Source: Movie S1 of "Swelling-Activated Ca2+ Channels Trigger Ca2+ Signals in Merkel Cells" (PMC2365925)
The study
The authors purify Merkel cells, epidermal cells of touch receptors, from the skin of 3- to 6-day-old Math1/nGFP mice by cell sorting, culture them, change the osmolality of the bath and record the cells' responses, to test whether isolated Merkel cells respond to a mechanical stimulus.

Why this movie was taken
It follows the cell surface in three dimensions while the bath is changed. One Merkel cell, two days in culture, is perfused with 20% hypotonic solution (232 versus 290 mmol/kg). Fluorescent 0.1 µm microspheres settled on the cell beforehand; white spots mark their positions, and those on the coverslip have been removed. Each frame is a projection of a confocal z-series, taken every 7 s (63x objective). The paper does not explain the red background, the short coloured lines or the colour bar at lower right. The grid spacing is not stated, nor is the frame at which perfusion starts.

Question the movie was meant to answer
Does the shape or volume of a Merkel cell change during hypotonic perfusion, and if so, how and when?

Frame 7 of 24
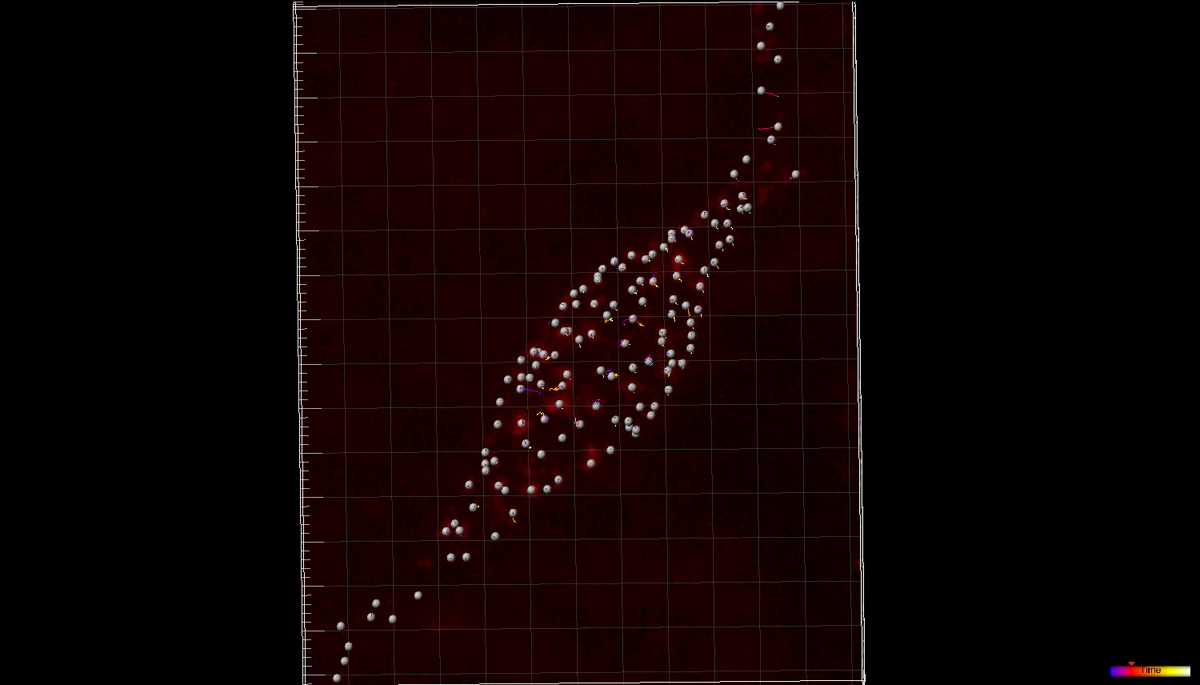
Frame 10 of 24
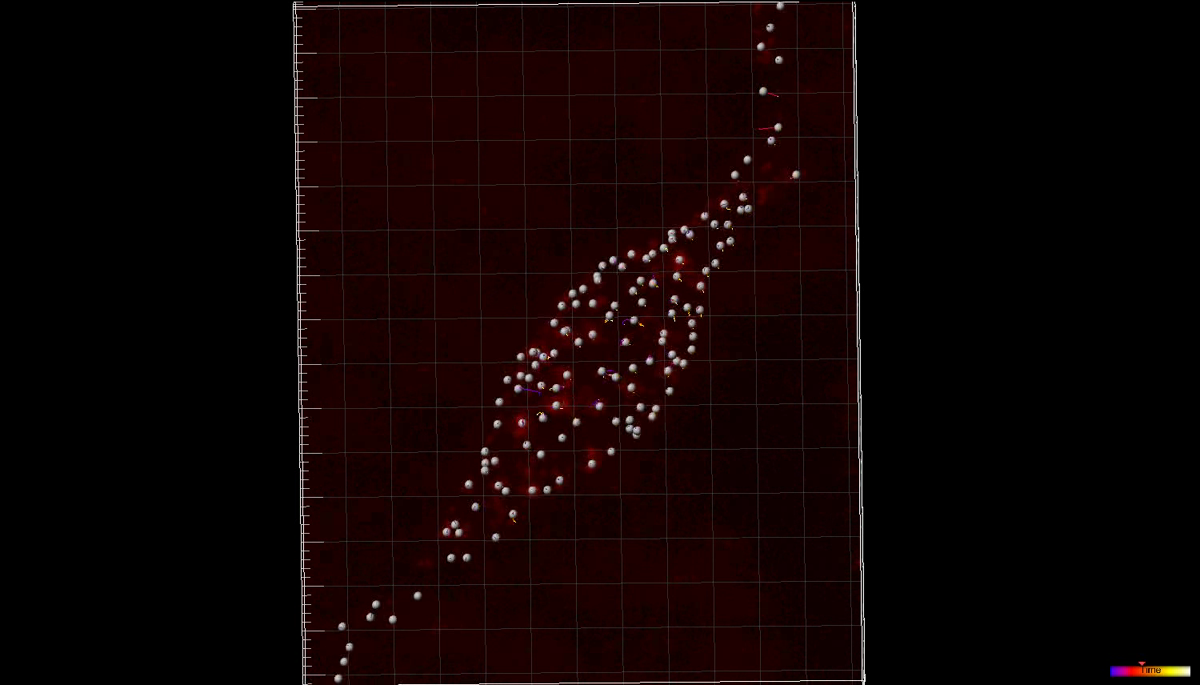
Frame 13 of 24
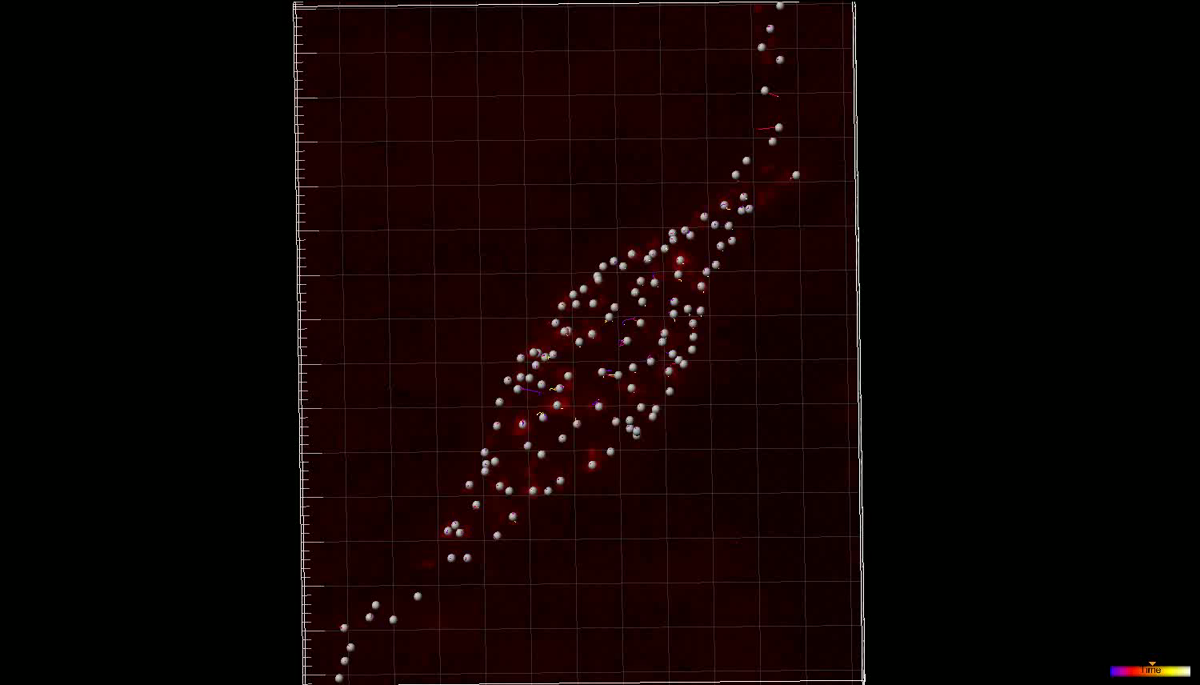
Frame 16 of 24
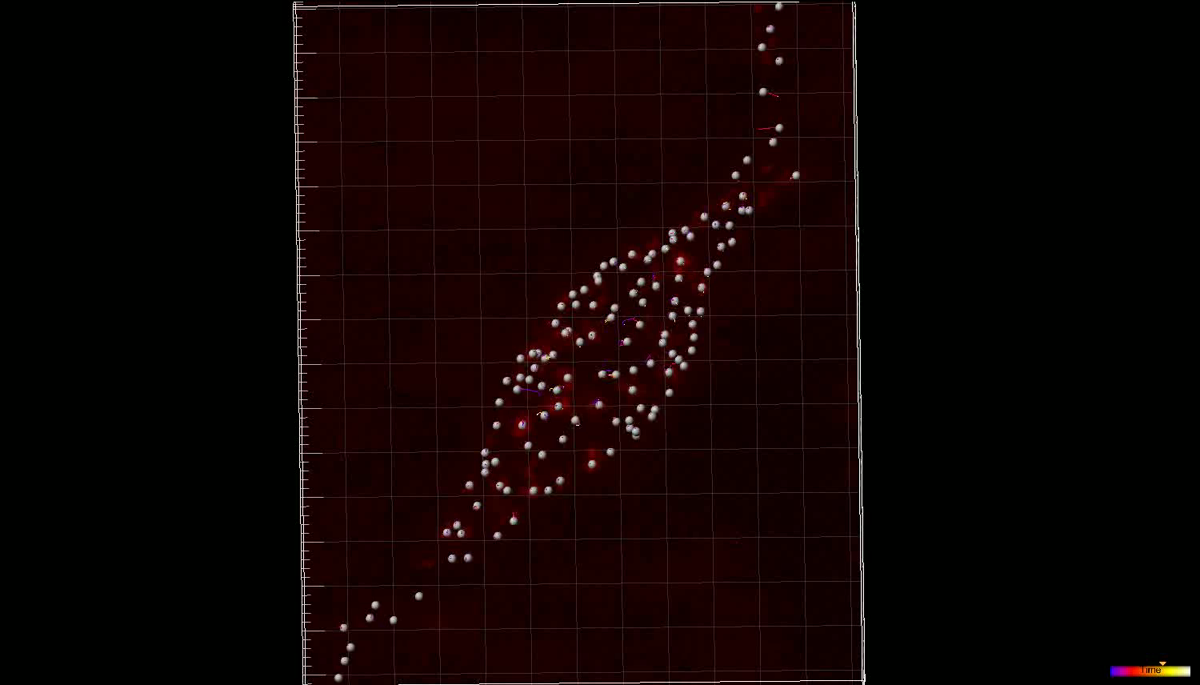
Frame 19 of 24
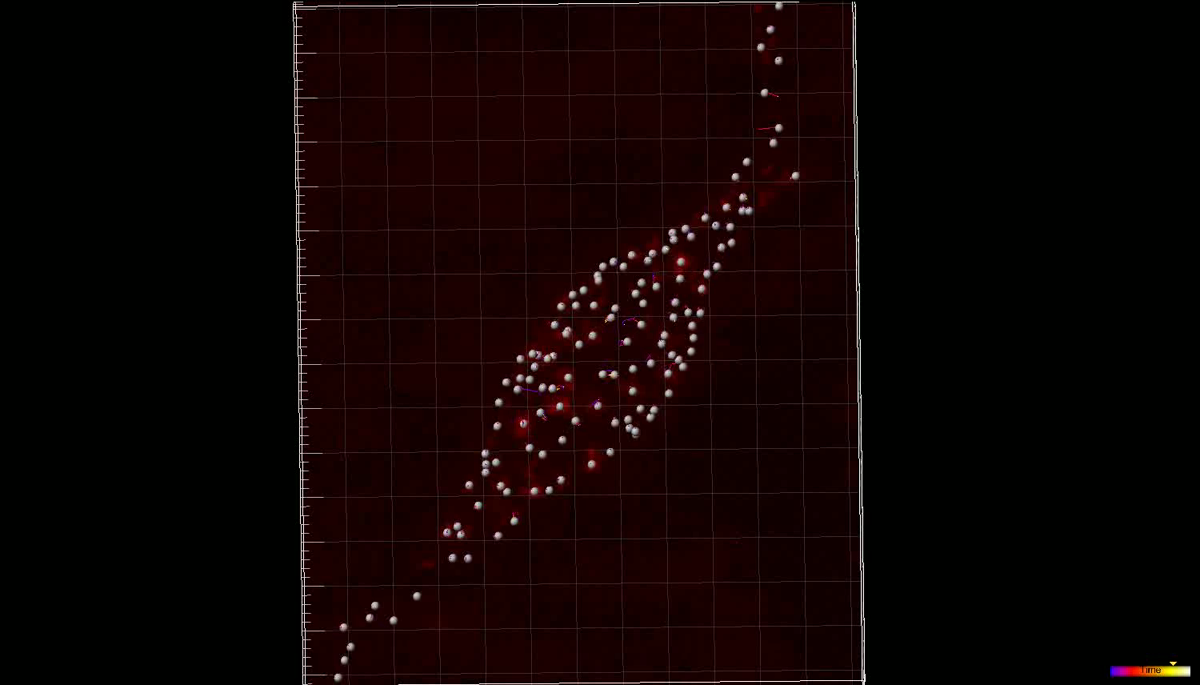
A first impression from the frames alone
Early track segments emerging through beads may give the sign and a lower limit of a hidden axial movement. Seen: from about frame 7 early-coloured track segments show through beads on the body, and by about frame 13 more clearly through those on the processes. Inference: if tracks run through bead centres and are depth-sorted normally, an old segment shows through a bead only when the bead has moved away from the viewer by more than about its drawn radius. That exceeds the 0.2 bead sideways movement of each flank. If the view is from above, this is sinking or a focus shift, opposite to a rising dome; if from the coverslip side, it would fit upward swelling. The body-before-process order suggests a part that is not rigid. The notes left the direction open, and the viewing side would settle it.

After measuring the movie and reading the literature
Bead marks probably reveal a focus jump
Small marks that suddenly show through most of the bead markers of one filmed cell probably come from a jump of the microscope's focal plane as the bath was switched, which the paper mentions, and not from the cell itself sinking.

What decides the cause could not be tested: bead heights relative to the coverslip are not in the movie. My attempt to date the marks by colour failed its own control. What follows is what is seen in one cell, then what is inferred.

The first reader saw track pieces showing through the bead markers and read them as a hidden movement away from the viewer, reaching the cell body before the processes. The marks are there. They rise from 9 of 125 beads in frame 5 to 81 of 124 in frame 7. Both body (66 of 97) and processes (15 of 27) show them in frame 7, with no significant difference at any of three thresholds. Before the step, later track pieces lie beside the beads but not over them. If the drawing respects depth, that order means movement away from the viewer. Whether the visible pieces are early ones is seen by eye on some beads only. I could not calibrate the size of the movement.

The process beads' delay to frame 13 is a compression effect. That frame looks like a key-frame, where colour returns to marks that were already dark. A body lead remains in frame 6 only, 36 of 97 against 2 of 28. It survives a looser threshold and shifted boundaries, but not the strictest threshold. A jump partway through one z-scan might produce it; that is untested, and the short axis shows no gradient.

In the same step, 12 of 14 coverslip glow features fade, against none in the step before. A stack shifted off the coverslip would do this. The cell-side control is imperfect: one of two automatically chosen features near the cell also faded, and of five chosen by eye three held steady and two dropped somewhat.

The paper supplies the likely cause. Figure 2B is broken at the solution change, and its legend names a transient focal-plane change. Frames 1-5, 6 and 7 onward fit its points if the cell is the same, an inference. Volume was measured from surface to coverslip, so a common step should cancel and the reported 7.3% swelling is not challenged. The word 'transient' fits poorly, since the glow stays lost to frame 24.

Movie S2 cannot test this. Axial jumps are well known in 3D time-lapse. I judge this an artefact the authors already acknowledged, at about 80%. What is left over is small: these rendered tracks should not be read as swelling without subtracting coverslip beads.

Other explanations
1. Real sinking or flattening of the cell (4%). For: the sign, if viewed from above. Against: 15/27 process beads are marked with the body at frame 7; 12/14 coverslip features change too; the paper measures swelling. 
2. Upward swelling seen from the coverslip side (6%). For: it is near the onset of swelling, and the viewing side is unknown. Against: thin processes show marks as often as the body; swelling does not explain the coverslip fading. 
3. Drawing order ignores depth, or compression alone (5%). For: the codec clearly distorts colour, accounts for the frame-13 change, and may alter faint glow (4/14 at 12 to 13). Against: dark marks persist through the re-coded frame 13 (49/96 and 17/27) and begin with the coverslip fading. 
4. Body really leads processes by one frame (5%). For: frame 6, 36/97 v 2/28. Against: one frame, lost at the strictest threshold, equal at frame 7. A jump partway through a z-scan could do the same, but that is untested, and marked and unmarked beads do not differ across the short axis (p=0.94).

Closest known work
PMC2365925 (source, opened in passages) is the nearest: same experiment, names the focal-plane change and breaks the volume plot there. Left over: only that the step shows as marks on the rendered beads, its sign relative to the viewer, and that it is not visibly transient in this movie. 
PMC10022679, Fast4DReg (opened in passages): axial drift and stage jumps in 3D time-lapse movies; same class of artefact, different samples, no bead-track sign. 
PMC5943362 (abstract only, not opened): focus loss in time-lapse. 
PMC4355067 and PMC2809319 (abstracts only, not opened): hypotonic swelling by other methods.

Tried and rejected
Dating marks by colour: rejected, because the decoder gives the same answer in pre-step frames (25/30 below time 7 in frames 1-5) as at frame 7 (28/41). First bead detection missed part of the field and was replaced. Drawn bead size as a depth gauge: about 44 px² in both groups, no step, so it gives neither distance nor viewing side. Later fading of marks as body upswing: groups do not differ at frame 24 (p=0.47). Hand-picked glow features were replaced by automatic ones, which weakened the cell-side control. A fit of matched body beads gives about 2.5-3% widening across the short axis in frames 8-17, in line with swelling, but it falls to 0.5% by frame 24, where nearest-neighbour matching is unreliable.

